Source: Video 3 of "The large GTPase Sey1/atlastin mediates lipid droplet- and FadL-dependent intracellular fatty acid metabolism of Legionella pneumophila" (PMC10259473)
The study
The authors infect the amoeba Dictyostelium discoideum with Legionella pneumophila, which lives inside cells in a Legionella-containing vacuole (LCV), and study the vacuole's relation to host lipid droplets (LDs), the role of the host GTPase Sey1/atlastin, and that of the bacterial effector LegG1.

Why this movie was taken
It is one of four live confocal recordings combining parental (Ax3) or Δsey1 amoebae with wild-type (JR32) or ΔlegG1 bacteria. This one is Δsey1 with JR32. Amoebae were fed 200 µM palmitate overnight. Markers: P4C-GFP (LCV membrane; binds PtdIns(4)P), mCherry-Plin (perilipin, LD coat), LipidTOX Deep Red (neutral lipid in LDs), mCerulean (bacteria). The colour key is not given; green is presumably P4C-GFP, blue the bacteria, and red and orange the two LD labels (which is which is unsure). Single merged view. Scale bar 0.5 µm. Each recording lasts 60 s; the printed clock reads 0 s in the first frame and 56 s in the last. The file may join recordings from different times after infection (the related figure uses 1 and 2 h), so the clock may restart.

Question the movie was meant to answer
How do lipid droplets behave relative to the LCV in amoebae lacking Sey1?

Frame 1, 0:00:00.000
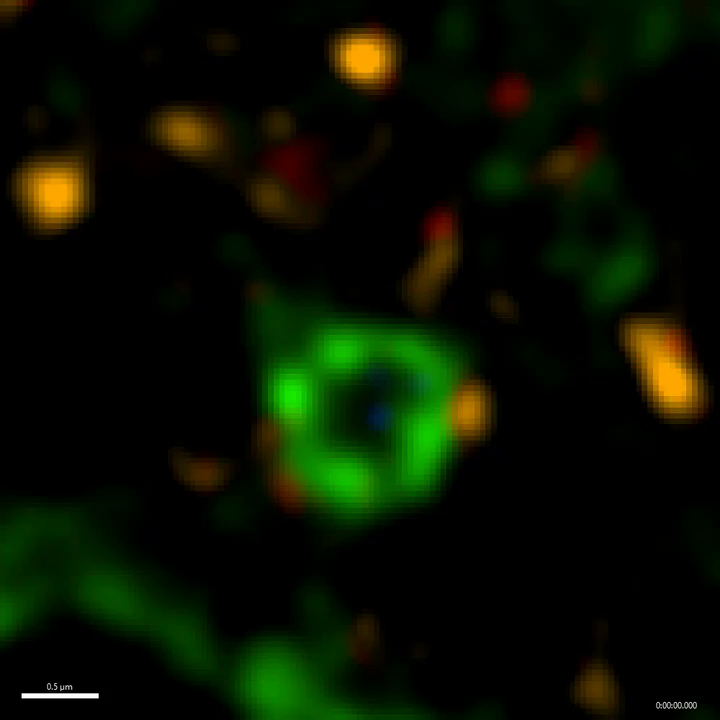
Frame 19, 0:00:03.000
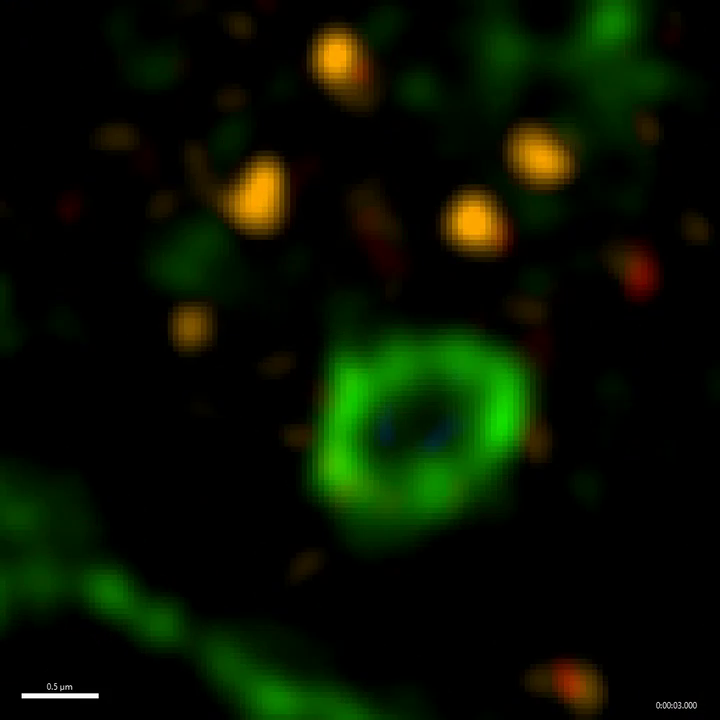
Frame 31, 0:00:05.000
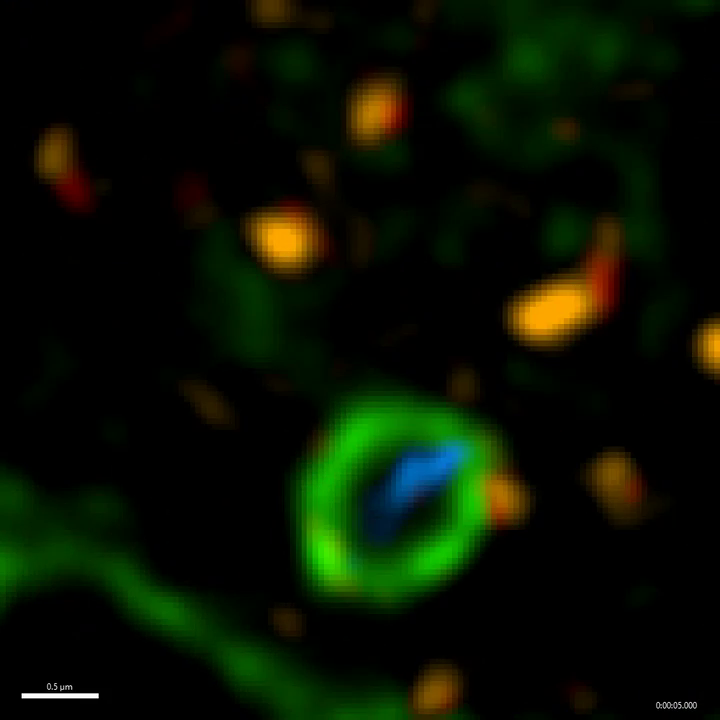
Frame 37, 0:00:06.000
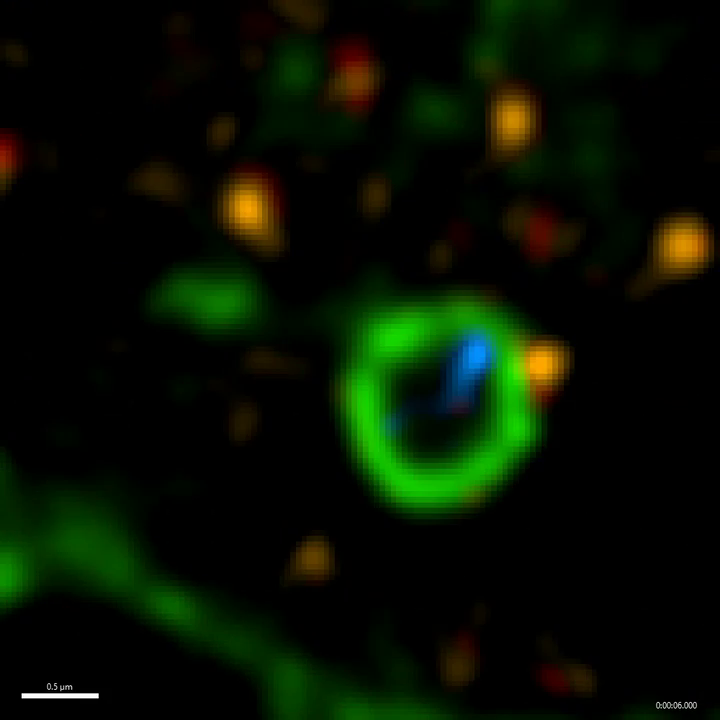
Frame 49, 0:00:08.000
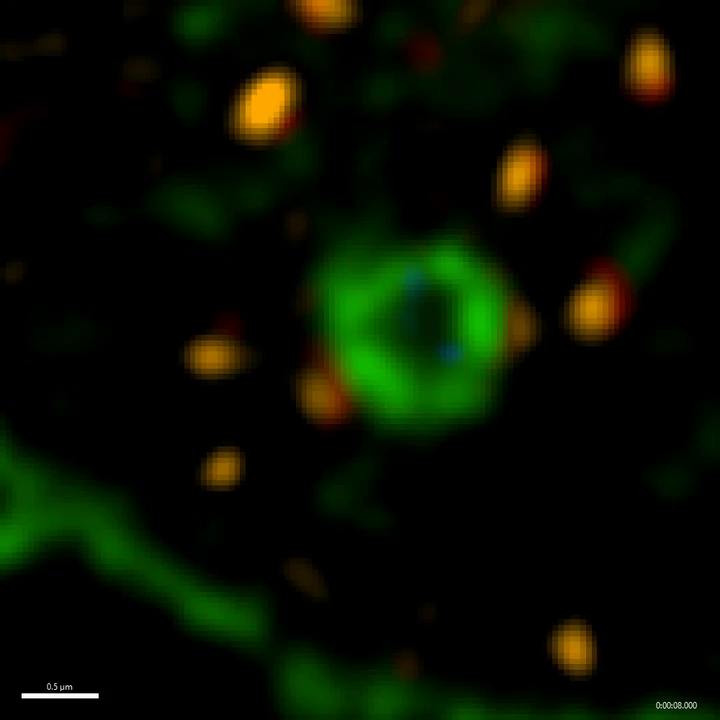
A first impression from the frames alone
Alternating contacts may be two long-lived droplets held at different depths on a bobbing vacuole. Seen: the side with the stronger droplet tracks the section through the LCV. Flank LD signal is favoured when the P4C-GFP ring is smooth and mCerulean is visible (5-6, 17-18, 30-32, 45-51 s). LD signal on the plasma-membrane side is favoured when the ring is patchy or filled and mCerulean is weak (9, 13-14, 22-25, 36, 40-41, 54-56 s). Inference: much of the apparent docking and loss may be the focal plane moving between two droplets attached at different latitudes, so contact could last much longer without Sey1 than the visible seconds suggest. Both sites show signal at 42-43 and 52 s, so the rule is imperfect.

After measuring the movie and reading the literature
Vacuole's depth decides which droplet contact shows
In one amoeba lacking Sey1, the side of the Legionella vacuole that shows an attached fat droplet follows how the single image plane cuts the moving vacuole, although not every loss of contact can be blamed on this.

The movie shows one Legionella vacuole in one Sey1-less amoeba, in a single view once a second for 57 s. Lipid droplets seem to dock and leave, now on the flank beside the bright bacterial end, now on the side facing the plasma membrane. The first reader proposed that the vacuole bobs through the image plane and that each depth reveals a different long-lived droplet.

Two needed tests limit the answer. There is no z-stack, so droplet identity cannot be followed. And when I asked whether contacts are lost as the depth turns unfavourable, the result was mixed: 7 of 14 losses did so, 5 happened at favourable depth; the depth step was unremarkable at flank losses (p=0.37) and marginal on the other side (p=0.046). None of three sister movies repeats the pattern; only Video 4 had good power (98%).

The observation itself holds. Using how far P4C-GFP fills the ring as a depth gauge, the flank shows a droplet in 15 of 20 equatorial but 5 of 27 polar frames, the other side in 4 of 20 and 23 of 27; a control sector is flat. The relation holds in both halves (surrogate p=0.0002) and across 11 episodes (p=0.0065). Free droplets, droplet count and the plasma membrane do not follow it, so this is not a whole-field focus change.

Geometry agrees. Flank droplets never lie well inside the outline (0 of 25), membrane-side ones often do (14 of 34), as a site above or below the equator should. Seen together in 13 frames, the sites keep a steadier angle than shuffled pairs (p=0.016).

Two single long-lived droplets are not shown. The membrane-side position spans about 110 degrees and jumps between 39 and 40 s, and the flank is empty in some good equatorial sections. Exchange at preferred sites, or tumbling, would look alike. I infer that depth or tilt sets which side shows a droplet in this vacuole (0.8), but is the main cause of individual losses only with probability 0.45.

The paper reports shorter contact and retention without Sey1, scored by visual association over 60 s. I found no treatment of section depth in the passages, figures or checklist read. Nearest opened work shows droplets moving with mycobacteria in Dictyostelium (PMC5245797) and fast 3D imaging of these vacuoles (PMC6299486).

What is left is one measured example of a known hazard: single-plane contact times depend on vacuole motion. It does not show that the Sey1 effect is biased; one movie per condition cannot test that. Fast z-stacks, or scoring equatorial frames only, would.

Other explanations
1. Real docking and leaving that coincidentally alternates with depth. For: 5 of 14 losses at favourable depth; a free droplet passes below at 34-39 s. Against: p=0.0002, both halves, episode test. 0.15 as main cause of the alternation. 
2. Preferred sites with different droplets exchanging. Same depth pattern, so one plane cannot exclude it. For: B's jump; nearest-spot steps only weakly smaller at the rim than free (33 vs 51 px, p=0.04) and not significantly smaller in the vacuole frame than in the lab frame (p=0.07). About 0.45 at B, 0.35 at A. 
3. Tumbling rather than bobbing. The mCerulean change could be tilt. Not separable here; about 0.35 as a contributor. 
4. Whole-field defocus or stage drift. Against: PM and LD count independent of fill. 0.05. 
5. Bleed-through, lag between channels, deconvolution, display. Bleed was subtracted (about 10%) and the control sector is flat. 0.05.

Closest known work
PMC5245797 (opened), nearest: in Dictyostelium, LDs stick to Mycobacterium marinum and move with it (S2 Movie). Same: held droplets judged by coordinated motion. Differs: exposed bacterial poles, no vacuole section or depth effect. 
PMC6299486 (opened): fast 3D resonant confocal of P4C-GFP LCVs, showing the lumen above and below the standard 2D plane; vesicles associate transiently at no fixed position. Differs: PtdIns(4)P vesicles, not LDs or Δsey1. 
PMC10259473 (source, opened): same data and contact times; no depth analysis found. 
PMC7318612 (abstract only): z-motion artefacts in single-plane imaging, in neurons. 
Left as new: a measured depth dependence of LD-LCV contact side in one vacuole.

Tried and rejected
Splices or repeats: only six-fold repeats. Whole-field focus change: rejected. Depth pattern in free droplets: absent. One rigid droplet at B: not supported. B's inset scaling with depth: no (rho -0.18). Losses explained by depth steps: not for A (p=0.37), marginal for B (p=0.046). Rim spots following the vacuole rather than the lab frame: p=0.07. Sister movies: 0 of 3, with good power only for Video 4.

